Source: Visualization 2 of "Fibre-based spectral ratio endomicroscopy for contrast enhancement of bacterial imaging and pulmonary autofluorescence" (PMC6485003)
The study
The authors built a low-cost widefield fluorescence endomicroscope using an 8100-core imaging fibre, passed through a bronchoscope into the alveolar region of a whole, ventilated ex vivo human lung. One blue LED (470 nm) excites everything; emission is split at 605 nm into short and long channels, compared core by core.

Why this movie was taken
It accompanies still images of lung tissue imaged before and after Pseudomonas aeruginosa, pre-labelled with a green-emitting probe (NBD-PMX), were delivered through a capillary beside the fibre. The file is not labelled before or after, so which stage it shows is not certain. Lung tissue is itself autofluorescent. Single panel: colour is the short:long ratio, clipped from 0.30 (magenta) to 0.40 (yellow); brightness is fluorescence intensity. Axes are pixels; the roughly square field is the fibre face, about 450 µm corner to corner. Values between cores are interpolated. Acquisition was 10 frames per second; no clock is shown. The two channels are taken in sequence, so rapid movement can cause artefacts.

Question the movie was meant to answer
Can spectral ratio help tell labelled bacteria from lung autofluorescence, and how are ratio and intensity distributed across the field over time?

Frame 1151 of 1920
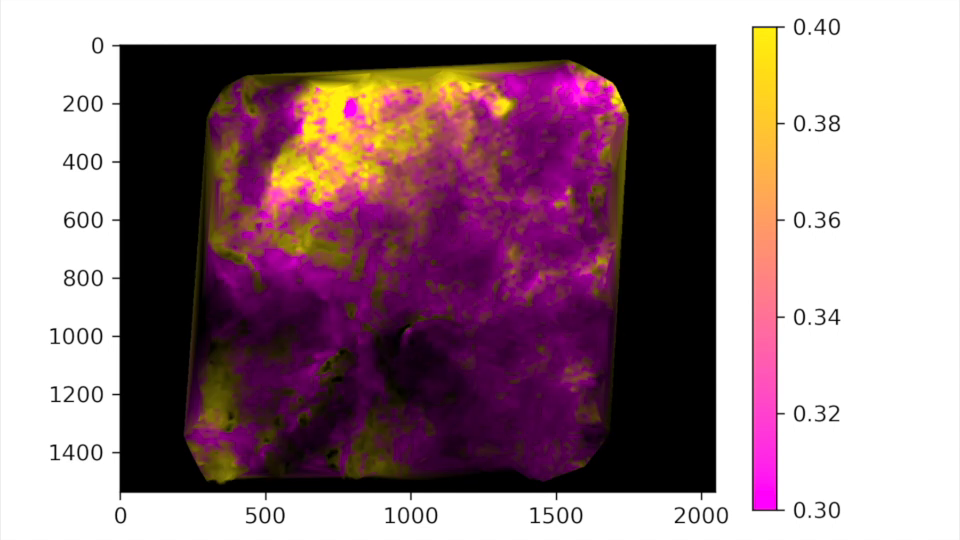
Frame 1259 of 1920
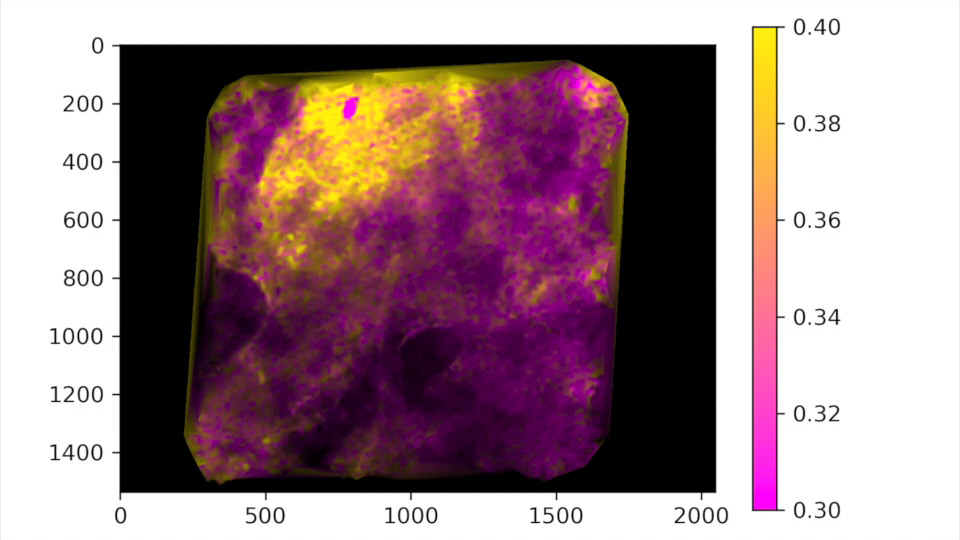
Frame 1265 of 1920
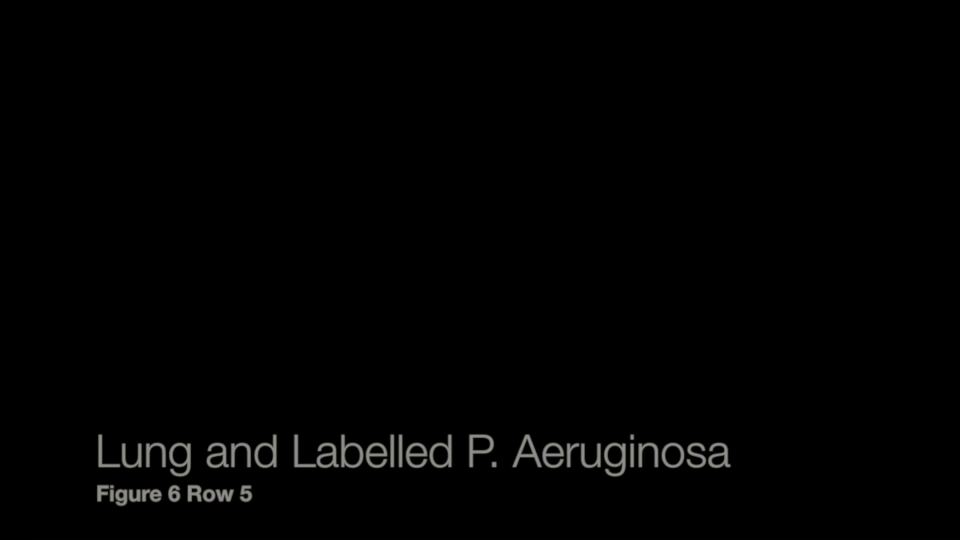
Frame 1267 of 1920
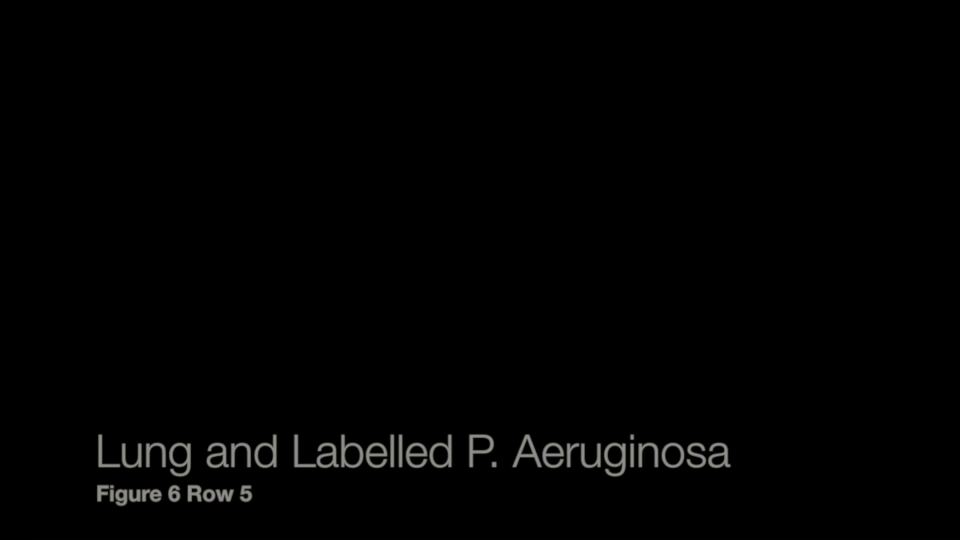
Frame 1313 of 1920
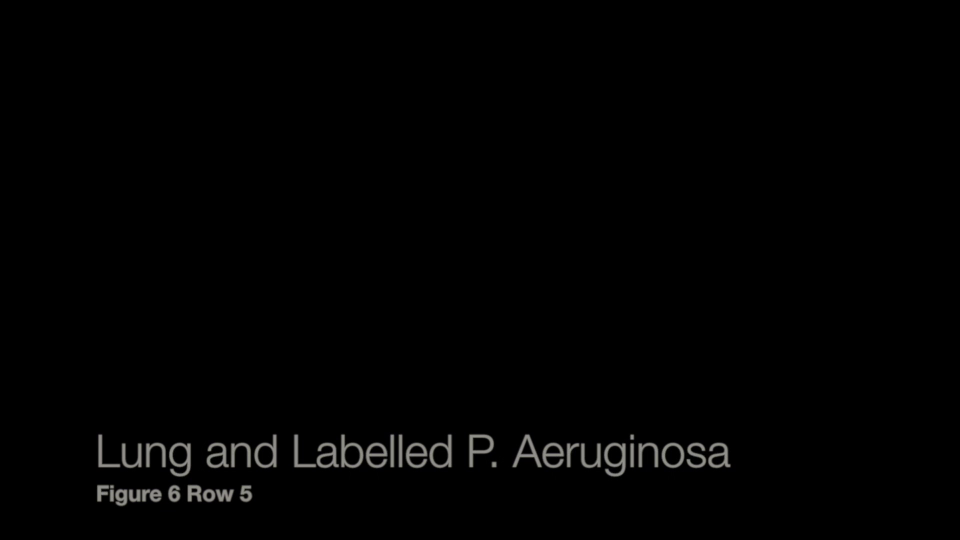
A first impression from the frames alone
One-image ratio swing goes in opposite directions in bright and dim tissue, which a simple exposure mismatch cannot do. Seen: at 1213 the bright region falls toward low ratio and shows a core-scale lattice, the adjacent dim tissue rises, and both have recovered by 1238 with no lateral shift. Established: a uniform gain or exposure error multiplies every ratio by the same factor, so it cannot raise one area and lower another. Inference: this revises my earlier note. The wall may have rocked along the optical axis between exposures, one part lifting while another pressed in; an additive background error or uneven light coupling could also do it. If tilt, the ratio map is recording wall mechanics invisible as sideways movement.

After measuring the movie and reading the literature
One-frame colour flip is probably uneven instrument shading
In one image of a still lung recording bright tissue turns redder while dim tissue turns yellower, but weaker copies of the same diagonal brightness pattern appear at the same place in the field over quite different lung tissue, so it probably comes from the instrument or fibre tip and not from local lung wall movement.

The cause cannot be proved here: raw short and long signals per core and chopper timing are needed and are not in the movie. The observation is real; the wall-rocking reading is not supported.

In a still stretch of the first labelled recording, one sampled image (1213) departs from its neighbours and the next is normal again. Ratio falls in the bright upper region and rises in a diagonal band of dimmer tissue, by -0.044 to +0.058 against about 0.01 in controls. Band-passed tissue shifted by a median 0.35 pixel, with one tile at 1.09; moving controls gave several pixels or more. The lattice is core-to-core variation already present in other images.

The first reader missed that brightness changes too, in the opposite sense (r = -0.74). The instrument takes a full-spectrum then a short-wavelength image, with a chopper in the long path, and derives long from the pair. A spatially uneven error in one exposure therefore raises ratio and lowers intensity in one place and does the reverse elsewhere. The reader was right that one uniform gain cannot.

I then asked whether the pattern belongs to tissue or to the field of view, using the 1213 map as a template. The brightness pattern recurs, more weakly and with either sign, in seven independent events across all five other recordings, three of them baseline. Clearly different rotations and mirror images gave no hits in four of the five; in the second recording they did, so that event is weak. The full pattern, brightness with ratio, was matched in 2 of 124 images of Visualization 1. Fine texture in the dimmed band faded with mean brightness, as shading would do, and a tilted plane explains only about 20%.

Several results go the other way. The ratio part is not matched above chance in the main file. The two Visualization 1 matches occur while tissue is moving, so motion could trigger them. Nothing else in 1213's own recording repeats it. Texture in the brightened flanks does not scale with brightness, and fine texture correlation drops at 1213. These leave room for the fibre tip lifting or tilting, which would also be fixed to the field.

My judgement is instrument shading about 65%, tip contact about 18%, local wall rocking about 8%. The paper already warns of sequential-channel motion artefacts; what it does not mention is a recurring field-fixed form, once seen in still tissue. The practical lesson is modest: treat single-image ratio swings accompanied by opposite brightness change as suspect.

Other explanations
1. Fibre tip briefly tilting or lifting against tissue: about 18%. For: tip geometry is also field-fixed; V1 repeats occur during motion; fine texture match drops. Against: 1213 lies in a still stretch, with multiplicative texture scaling in the band. Not excluded without raw channels.
2. Local wall rocking along the optical axis (first reader): about 8%. For: motion clearly gives sign-mixed ratio errors at 1133, 1169-1185 and 1337. Against: similar field-fixed map over different tissue; a plane fits only 18-22%.
3. Additive background error: about 5%. A uniform offset in one channel gives one sign only; an uneven offset is not excluded.
4. Display effects (per-image rescaling, clipping): about 4% alone. Rescaling cannot change ratio but may inflate intensity change (1213 change against own log intensity r = 0.50).
5. Uniform gain or exposure error alone: excluded, as the reader says; uneven gain is not.
6. Bacteria or real spectral change: under 1%; the pattern also occurs before bacteria were delivered.

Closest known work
Nearest, opened: PMC6485003 (source). Same sequential-channel weakness, attributed to motion; what is left is only that a similar shading pattern recurs in the same field position, once in still tissue. PMC8116667 (opened, passages): two-frame subtraction in fibre-bundle endomicroscopy gives artefacts when the probe shifts between frames; differs in being optical sectioning with lateral shift. PMC12251131 (opened, passages): motion handling and frame rejection in lung fluorescence-lifetime endomicroscopy; differs in contrast and in using lateral registration. PMC7040435 (not opened, abstract only): motion artefacts in multiframe structured-illumination endomicroscopy. A search on chopper synchronisation artefacts found nothing closer.

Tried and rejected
Separate S and L reconstruction: inconclusive, display scaling unknown (intensity/ratio slope -2.2, not the -0.75 expected if only L changed). Global phase correlation: insensitive to real tissue motion in V1, replaced in a check (a check failed on a software argument). Ratio test in baseline main clips: impossible, clipped to magenta; V1 used. First template scan lacked an orientation null; redone in checks. Image 1337 (r 0.64) dropped as evidence because the whole field was moving (SD 0.58). Neighbouring hits of opposite sign (221/225, 1881/1885) are not counted twice, since an outlier enters its neighbours' reference. The V1 and clip 1 hits are the same raw images (221 = V1 270, r 0.992) and are counted once.

